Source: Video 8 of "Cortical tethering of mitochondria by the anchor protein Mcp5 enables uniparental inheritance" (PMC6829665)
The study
The authors use fluorescence microscopy of fission yeast (Schizosaccharomyces pombe) to follow the mitochondria of two mating cells through meiosis, and test what the cortical anchor protein Mcp5 does in their distribution and inheritance. Mcp5 was already known to bind the membrane, and to bind the motor dynein through its coiled-coil domain.

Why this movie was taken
It tests the coiled-coil domain. One parent (PT1650) has intact Mcp5 and mitochondria labelled with Cox4-GFP, an inner-membrane protein; the other (FY16897) makes Mcp5 without the coiled-coil domain and has unlabelled mitochondria. Only the GFP channel is shown, in an intensity colour map (warmer, brighter colours mean more signal), so all signal comes from labelled mitochondria. Single panel, confocal, probably a maximum-intensity projection. Cells chosen for such movies were about to fuse or already in the horsetail stage (meiotic prophase). One frame every 15 min for 12 h; the printed clock is hours:minutes. No scale bar is visible in the frames supplied.

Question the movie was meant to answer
Where are the labelled mitochondria in the mating cells over time, and does their distribution change when one parent's Mcp5 lacks this domain?

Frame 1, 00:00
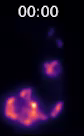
Two fission yeast cells of opposite mating type are mating. In this species, starved partners fuse at their tips, their nuclei fuse, and dynein swings the zygote's nucleus back and forth (the horsetail stage) before two divisions yield four spores. Mcp5 sits at the cortex and anchors dynein for those swings. Mitochondria cannot be made from scratch, so spores must inherit them from the parents. The cross asks whether Mcp5 also holds mitochondria at the cortex through its coiled-coil domain, and so keeps each parent's set in its own half. After fusion, the mutant parent's half should be poorer in intact Mcp5, although protein from the intact parent could spread into it.

At the start, Cox4-GFP shows the labelled mitochondria mainly as thick, linked tubules and clumps around a dimmer centre, possibly the nucleus or a vacuole, in what is probably the PT1650 parent's body. Further labelled pieces lie apart from this mass, in a curve leading away from it: a short rod, a compact forked body and two faint spots. They may already be in the partner's half of a bent zygote, or still in the parent's own cytoplasm. With no cell outline or nuclear marker, neither fusion nor the horsetail stage can be confirmed.

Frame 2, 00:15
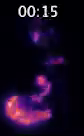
The mitochondria are rearranging on a scale of minutes, with the main body and the outlying pieces behaving differently. The main mass stays at the same end, but its inner clump and upper lobe are gone. Most of its Cox4-GFP now forms a thick crescent around a dim interior, probably following the cell's rounded end. That fits tubules held against the cortex, though a nucleus or vacuole pushing them outward would look similar.

The outlying mitochondria have moved or changed shape. The rod and forked body are no longer where they were; a rounded piece with a curved tubule now lies nearer the mass, a dimmer rod lies beyond it, and one distant spot is brighter. Fifteen-minute gaps prevent matching pieces, so net transfer away from the mass is not shown. These pieces are probably less firmly held and carried with the stirred cytoplasm, perhaps by horsetail movement, but whether they occupy the mutant partner's half remains unclear.

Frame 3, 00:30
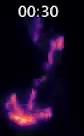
Mitochondria outside the main mass have been redistributed along the cell's length, while the mass itself stays at its end. The rounded piece and curved tubule near the mass are gone. A broken, nearly linear trail of Cox4-GFP now leads outward to a bent tubule with a bright clump at its far tip, in a region that held only a dimmer rod at 00:15. This suggests net movement of labelled material away from the mass, although fusion, stretching or a change in focus could contribute.

In vegetative fission yeast, mitochondria are distributed by attachment to dynamic microtubules rather than by motors (PMC4457142), but in this study's own meiotic zygotes (Video 1) they are fragmented and not associated with microtubules. Here the trail is more likely loose mitochondria stretched or swept along the narrow cell by cytoplasmic movement.

The main mass keeps its curved, strongest signal at the cell end, with arms and a thin tubule now reaching inward. A persistent base with mobile branches fits cortical holding better than a wholly free network. Whether the far clump lies in the mutant partner's half is still unknown.

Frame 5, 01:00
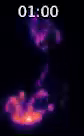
The outward extension was not stable: the labelled mitochondria thrown out along the cell axis had largely withdrawn or dispersed by 00:45. The bright far clump and its bent tubule were gone by then, leaving a dim fragment midway and a thick hooked tubule at the main mass. By 01:00 the hook has been replaced by an arc around a dark space, perhaps a vacuole or nucleus, with only a thin trail beyond. The net outward movement suggested at 00:30 was therefore mostly a transient excursion, as expected of mitochondria that are stirred about but not captured at the far cortex.

The main mass's base has kept the strongest Cox4-GFP at the same cell end while its arms were remodelled, which continues to favour anchorage there.

At the far end, a dim patch has gradually broadened and brightened. A few labelled mitochondria may be settling there, or Cox4-GFP may be diluting into unlabelled partner mitochondria by fusion; a neighbouring or out-of-focus cell is also possible.

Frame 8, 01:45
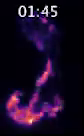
The labelled mitochondria are again extending along the cell axis while the main mass stays at its end. The thin trail has become a stout midway tubule, already brighter and separate by 01:30. By 01:45 the arc around the dark space has opened into a branch pointing toward it, with only a faint gap between them. The narrow cytoplasm could align the two and bring them close enough to fuse, but continuity is not resolved. A side arm has also lengthened from the mass, so remodelling is not purely axial.

The main mass has thinned inside, leaving its strongest Cox4-GFP in a crescent along the cell end, much as at 00:15. This repeated return to the periphery again favours cortical holding, although a nucleus or vacuole could still shape it.

The far patch briefly formed a tubule pointing toward the midway piece at 01:15, then faded to a few spots. That weakens my earlier suggestion of progressive settling or dilution there; so far, little label accumulates at the far end.

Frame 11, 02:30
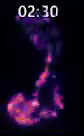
The labelled mitochondria have kept their overall layout for 45 minutes while local branches are remodelled. The midway tubule stayed in nearly the same place and orientation throughout, its outer part only thinning into a beaded tip by 02:30. This qualifies my earlier picture of freely stirred outlying pieces: this tubule may be held for a time by the cortex, or lodged between the nucleus and the cell wall, although video compression can make structures look stiller than they are. Its inner end still faces the main mass across a faint gap, and the mass's branch has shortened into a bright knob, so no fusion is shown.

The main mass changed from an open crescent to a rounder body around a dimmer interior by 02:00, without leaving its cell end. Its side arm gathered Cox4-GFP into a bright clump at 02:00–02:15; by 02:30 a rod and a separate flat tubule occupied that region, suggesting spreading or fission.

The far region remains dim, so substantial transfer of label there is still not evident.

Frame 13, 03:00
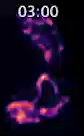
Labelled mitochondria now reach both the midway and the far region in more resolved form, while the main mass stays at its cell end, still consistent with anchorage. The midway tubule held its place until 02:45, losing its beaded outer tip while a thin strand formed between it and the main mass. By 03:00 an arch around a dark space has replaced it, with a limb tapering to the mass. Fusion with a neighbouring tubule, or bending around a nucleus or vacuole, could produce this, so the stable hold I proposed was temporary. The tubules also look thinner at 03:00, but the whole video image sharpens in that frame, so thinning is not established.

The main mass opened from a rounded body into two thick arms. The side arm's flat tubule gathered a bright clump, then joined or overlapped an oblique rod.

Between 02:45 and 03:00 the far haze gave way to a chain of discrete pieces. Label in the far third is nevertheless about twice its 01:30 share (15% against 7% of the displayed signal, comparing frames of similar quality), so some gain there is likely, through transfer or fusion with partner mitochondria. Its onset within these 90 minutes and its persistence cannot be told.

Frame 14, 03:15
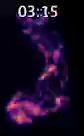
The labelled mitochondria now nearly bridge the gap between the midway region and the far region. The arch's limbs have faded to faint traces within 15 minutes, while bright Cox4-GFP remains near its former apex and a second bright piece lies just beyond. From there a thin strand runs outward to the far chain, where a compact piece stood at 03:00, and another piece lies beside it. Loose mitochondria may be stretching or drifting along the cell axis, though fusion with far mitochondria or a focus change could give the same picture.

Several far pieces have kept their positions, though dimmer, so the chain was not just a one-frame appearance. Whether they carry label across into the mutant partner's half still cannot be told without a cell outline.

The main mass keeps its strongest signal at its cell end, but its inner arm now reaches the side arm, whose bright clump is gone and whose outer part has a new bright spot. Anchorage there and spreading elsewhere can therefore coexist.

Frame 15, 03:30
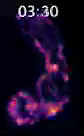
The labelled mitochondria now form a nearly continuous path from the main mass through the midway region and outward, with a second strand lying along the cell's outer flank. A curved limb has reappeared beside the dark space where the arch stood at 03:00, so the arch was probably thinned or out of focus at 03:15 rather than dismantled. Beyond it, the outward strand is thicker and meets a compact bright piece. Stretching along the narrow cell could form such a path, with fusion or Cox4-GFP spreading within it refilling the thin stretches; physical continuity is not resolved. The flank strand, only faint at 03:15, suggests that some mitochondria are spreading along the cortex outside their original end.

The main mass has opened into a rim around a dim interior, with a clump on its inner side. The brightest signal has shifted to the base of the side arm, so mitochondria still line the cell end but are no longer most concentrated there. Retention at the periphery therefore allows considerable redistribution nearby.

The most distant pieces have mostly faded, weakening the case for lasting spread to that end.

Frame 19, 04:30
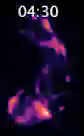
The labelled mitochondria now split toward two ends, with a largely depleted middle: the far third holds about 27% of the displayed label, against 7% at 04:15, while the middle third drops from 16% to 4%. Until 04:15 the main mass kept a rim and a bright side arm. The midway tubule shortened to a rod, while the flank strand seen at 03:30 lengthened into several strands along the outer flank, probably near the cortex. By 04:30 the rod and most of the strands are gone, and a thick branched tubule with a bright rod beyond it occupies the far region. The strands may have shifted outward and merged there, although fusion with unlabelled partner mitochondria could also spread Cox4-GFP. The 04:00 and 04:15 images are nearly copies of 03:45 and the video image is renewed at 04:30, so this shift need not have taken only 15 minutes; it happened some time between about 03:45 and 04:30.

The main mass has lost much of its upper rim, and the side arm has condensed into an oblique body nearer to it, yet strong signal stays at the original end. My 03:30 doubt about far-end spread now looks premature: this is the strongest label there so far, as weakened anchorage would allow, but it needs to persist, and the partner's half remains unidentified.

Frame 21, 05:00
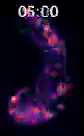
The labelled mitochondria are spreading into more, smaller pieces, and the label at the far end has persisted. By 04:45 the oblique body beside the main mass had broken into two weaker clumps, while a bright clump appeared on the outer flank, partway toward the far region. It probably came from that body, though a focus change could also reveal it; by 05:00 it lies slightly farther out along the flank.

The far tubule lost most of its side branch and aligned with the rod at 04:45, then became a row of rounded pieces by 05:00, with more Cox4-GFP toward the tip. Mitochondrial fission could produce this beading, and fragmented mitochondria are also seen in this study's zygotes with intact Mcp5 (Video 1), so beading by itself is not a sign of lost anchorage; compression exaggerates it here.

The original end stays labelled, but its rim has shrunk to a bright spot and its base has become diffuse. Retention there is now partial, as locally weakened anchorage would allow; neither the partner's half nor the meiotic stage can be identified.

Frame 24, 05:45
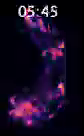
The labelled mitochondria are gathering into separate groups. In the far region, the beaded row has divided. The clump nearer the middle shifted toward the outer flank by 05:15, then by 05:30 gave way to a flank spot and a band lying across the cell. The rod dimmed and was gone by 05:45, as Cox4-GFP brightened nearer the far tip. Tip and band now border a dim gap that could hold a nucleus, so mitochondria may be arranging around meiotic nuclei, but without a DNA marker this is a guess.

At the original end, the thin rim disappeared by 05:15 except for a spot, and the diffuse base steadily condensed into a compact body inside the end. The loss of signal at 05:00 was therefore partly redistribution: label stays at this end but lines its edge less, consistent with released cortical anchorage. The flank clump dimmed at 05:30 and brightened again, without clear net travel.

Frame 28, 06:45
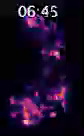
The labelled mitochondria still lie in the separate groups seen at 05:45, and the stretch between the two ends stays nearly empty, with only about 4% of the displayed label. At the original end, a ring around a dim interior had replaced the compact body by 06:00, and it then held its place while its upper side dimmed and Cox4-GFP looked strongest along one side and at the base. Mitochondria may be wrapping a nucleus or developing spore here, or a vacuole; renewed signal near the edge also means cortical release is not established. The 06:00 image is freshly renewed and the next ones change very little, so both the sudden opening of the ring and the calm after it may owe much to video compression, and the mitochondria cannot be said to have come to rest.

The flank clump had spread inward by 06:00, looked concentrated on its inner side at 06:30, and formed a bent band by 06:45. The far tip and crosswise band persisted, without drifting back. Label at the far end has now lasted over two hours, so it is no brief excursion, but transfer into the mutant partner's half, or into spores, remains unproven.

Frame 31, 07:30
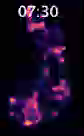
The labelled mitochondria are still being rearranged locally, while the groups at both ends persist. The crosswise band broke up by 07:00: its bright core dimmed, a short piece appeared slightly farther out, and a spot lay on the middle side. By 07:30 a bright band lies close to the old position, so there was little net travel; fission and fusion could produce this, but neither is resolved. A second small piece has lasted from 07:00 to 07:30 in the stretch I called nearly empty. With the band and flank clump, these pieces now loosely border a dark, elongated space, perhaps a nucleus or forming spore, though no marker confirms this.

At the original end, a bright spot beside the body is now joined to, or overlapped by, an arm reaching inward from it. Its ring has become narrower, with strong Cox4-GFP still at the base. The far tip changed from a clump to a crossbar. The band, arm, narrow ring and crossbar all appear at 07:30, when the video image is renewed, so their timing and abruptness are uncertain. Persistent label at both ends favours dispersal over return to one end, but does not identify which parent's half is occupied.

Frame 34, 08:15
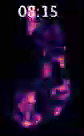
The labelled mitochondria are building up again between the two ends, so the earlier two-ended split is softening. The crosswise band dimmed steadily to 08:00 while the piece on its middle side brightened, leaving a hooked clump there by 08:15. Mitochondria probably moved or fused inward, so the band's stable position, noted at 07:30, did not last. The small midway piece grew steadily into a stout rod, perhaps by fusion or gathering of dim tubules. Rod, hook and flank clump still border the dark space; the flank clump split at 08:00, then closed around a small dim centre, which could be a vacuole or a forming spore.

At the original end, the two outermost spots faded away as Cox4-GFP concentrated on the body's inner side. The base still curves brightly along the end, so mitochondria are retained there despite local loss from the edge. The far-tip crossbar drew back toward one side, but label persists at both ends.

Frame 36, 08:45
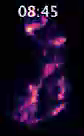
The labelled mitochondria thin out at the original cell end as they draw toward the middle, and label rises again in the far region. The main mass's inner clump lengthened by 08:30 into an oblique column, while the bright base faded; by 08:45 the original end holds about half of the displayed label, down from 64% at 08:15. The column is now narrower, and a faint strand nearly joins it to the midway rod, which has tilted into line. Loosely held mitochondria stretching or drifting along the cell could explain this, though continuity is unresolved. The base I read as retained at 08:15 is now only a dim line, so holding there looks weak at this moment, but a change in focus or accumulated compression error could also dim it.

The flank clump opened into a thin strand along the cell edge, and the piece below it stretched into a strip. Its dim centre was therefore probably not a forming spore. Column, rod and strands now surround a large dark space, possibly a nucleus or vacuole.

The hooked clump dimmed, then vanished as a rod appeared farther out. Outward movement is possible, though compression may exaggerate the jump. The far tip is again crossbar-shaped and brighter, so label persists there.

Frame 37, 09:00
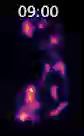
The labelled mitochondria are still held at the original end. Cox4-GFP is strong again at the base, near the cell edge, at about its 08:15 level, and a broad bridge joins this spot to the column, which is now thicker and brighter. Mitochondria probably slid back along the column or rejoined it, although a focus change or the renewal of the video image in this frame could restore the base this abruptly. The dim base at 08:45 is therefore weak evidence that holding there had failed.

The midway rod has given way to two pieces: a small one whose faint trail still runs toward the column, and a larger one against the outer flank. Fission or stretching could produce this pair. The flank strand is replaced by a short rod lying farther inside, while the strip below it persists. Together they still border dark space, but their shifting positions give no firm sign of a spore outline.

In the far region, the crossbar has contracted into a clump and a spot, and the rod into a compact piece. Label therefore remains at both ends, supporting dispersal with partial retention.

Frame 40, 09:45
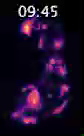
The labelled mitochondria are clearing from the dark space in the middle and collecting around its border, while both ends keep their label. A flank piece appeared faintly at 09:15 and brightened while the inner rod was still visible; by 09:45 the rod was gone. Because the two coexisted, a simple sideways slide is unlikely; fusion with flank tubules or refocusing is more plausible. The midway pair joined into an arch by 09:15, then beaded into a cluster, probably by fission. A nucleus or forming spore could keep mitochondria out of this space, as could a vacuole.

At the original end, the column lost its bright top, then rounded into a compact body by 09:45. The base spread into a strip along the cell end, and the broad bridge I noted at 09:00 gave way to a dark gap, so that connection was temporary.

In the far region, the tip clump brightened and a thin rod emerged gradually, so label there is persisting and may be growing.

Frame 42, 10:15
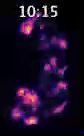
The labelled mitochondria are settling around a dim space at the original end, while the middle and far groups mostly rearrange in place. The compact body there put out a lobe toward the cell edge by 10:00, which became a bright spot by 10:15 as the body shortened and tilted. The base strip condensed and brightened, and the edge spot beside it strengthened in step. Body, edge spot and base now surround the dim space, which could be a forming spore, a nucleus or a vacuole. Renewed label near the edge shows that this end still retains mitochondria, but not whether the cortex holds them.

The midway cluster thinned gradually into three separate pieces, continuing the beading, probably by fission. The flank piece gained a faint inward tail, while the strip below it stayed put.

In the far region the tip clump persists, but the thin rod faded into haze as the outer piece gained an inward arm. My suggestion at 09:45 that label there may be growing is therefore not supported; local redistribution fits better.

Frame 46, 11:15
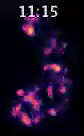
The labelled mitochondria at the original end have closed into a nearly complete ring around a dark space. The edge spot lengthened into a band and met the base by 10:45, while the compact body drew out into an oblique inner limb; by 11:15 the ring is beaded but the space inside is clearer. The arrangement has built up over an hour, so something probably excludes mitochondria from this space, such as a nucleus or forming spore, though a vacuole is still possible and earlier rings here did not last.

In the middle, the three midway pieces became a short bar and spot by 10:30, dimmed by 11:00, then formed a bright crosswise band at 11:15. Tubules probably fused or gathered there, although compression or refocusing may exaggerate the jump. Haze inside the flank condensed into a rod as the flank piece shrank, so some label may have shifted inward.

The far tip clump persists while its neighbours fade, so label remains dispersed along the cell.

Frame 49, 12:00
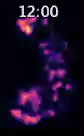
The labelled mitochondria end the movie dispersed along the whole mating pair, without four clear spore-like clusters. Roughly 60% of the displayed label lies in the third at the original end and a fifth in each of the other two, against about 87% in the original third at 00:00. At the original end, the ring persisted until 11:45, then split by 12:00 into an inner arch and a crescent along the cell end, leaving a smaller dark space. The video image is renewed in this last frame, so the step may look more sudden than it was; a nucleus, vacuole or forming spore could still have shaped the ring.

In the middle, the crosswise band dimmed by 11:30, then shifted slightly back toward the original end and became two pieces. The inner rod briefly joined or overlapped a strand to the flank, then separated again, so tubules there probably still fuse and divide.

The far-tip clump enlarged and brightened by 11:30 and then kept its signal, probably by local gathering, although the clock partly covers it. Label held at both ends fits weakened anchorage on the mutant side, but without cell outlines or a comparison cross, this movie alone cannot show that the coiled-coil is responsible.

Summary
Mcp5, made only in meiosis and sitting at the cell cortex (PMC1885245), is the proposed anchor that holds each parent's mitochondria at its own cell pole (reported for standard strains, PMC8129777). At 00:00 about 87% of the displayed Cox4-GFP lay in a thick network at one end, probably the PT1650 parent's body, with smaller pieces beyond it. Until about 03:45 this mass stayed at its end, often as a peripheral crescent, while thin tubules repeatedly extended and withdrew (00:30–01:00), lingered midway (01:45–02:45) or reached outward (03:15–03:30). By 04:30 a thick tubule occupied the far region as the mass lost its upper rim, and label persisted there for the remaining 7.5 h. From 05:00 the mitochondria were mostly separate pieces that regrouped, probably by fission and fusion. After 07:30 label also rebuilt between the ends. The movie ended with about 60% of the label at the original end and a fifth each in the middle and far thirds. Microtubule transport is an unlikely cause, since meiotic mitochondria in this study are described as fragmented and free of microtubules (Video 1). No nuclei or spores could be identified, so the changes cannot be assigned to meiotic stages.

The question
The movie answers this partly. Labelled mitochondria are concentrated at one end early (00:00, 02:30), then also abundant at the far end (05:00), and spread along the pair from 08:45 to 12:00. The far third held on average about 9% of displayed label before 04:30 and 23% afterwards, with partial retention at the original end. In the study's intact cross (Video 2), the two parents' mitochondria lie in largely separate halves in both the horsetail zygote and the ascus, whereas in other cells of this mutant cross (Video 7) labelled mitochondria run along the whole zygote and ascus. The comparison supports a need for the coiled-coil in keeping the parental sets apart. It does not separate failed anchoring of mitochondria from disturbed dynein anchoring, nor movement of mitochondria from fusion that passes Cox4-GFP to unlabelled ones, and the fusion site and partner half are not visible here.

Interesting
1. Label became abundant at the far end between about 03:45 and 04:30, after hours of brief excursions. The apparent 15-minute jump is not reliable, because the video image was nearly unchanged before 04:30 and renewed in that frame. Confidence is high that the gain lasted, low for its speed or for a stage-dependent release. Faster imaging of raw data with nuclear and spindle-pole markers would time it.

2. The original end kept label throughout, but its peripheral signal rose and fell (05:00, 08:45, 09:00, 12:00), so holding there may be partial even in the intact parent's half, perhaps as Mcp5 is diluted or turned over after fusion. Confidence in partial retention is moderate, in the individual dips low because recoveries coincide with renewed video images, and in the cause low. Tagged Mcp5 imaged with mitochondria and a membrane marker would test it.

3. Mitochondria repeatedly bordered dark spaces, with rings at 06:00 and 11:15, but four spore-like clusters never became clear. In other work, horsetail movement lasted about 2 h and meiotic division followed about 45 min later (PMC4359684), so 12 h would normally cover meiosis; this zygote may have been slow or arrested, or its spores may simply be unresolved. Confidence in the pattern is moderate, in its identity low. Nuclear, vacuole and forespore-membrane markers would distinguish these, and differently labelled parental mitochondria would show whether spores receive mixed sets.

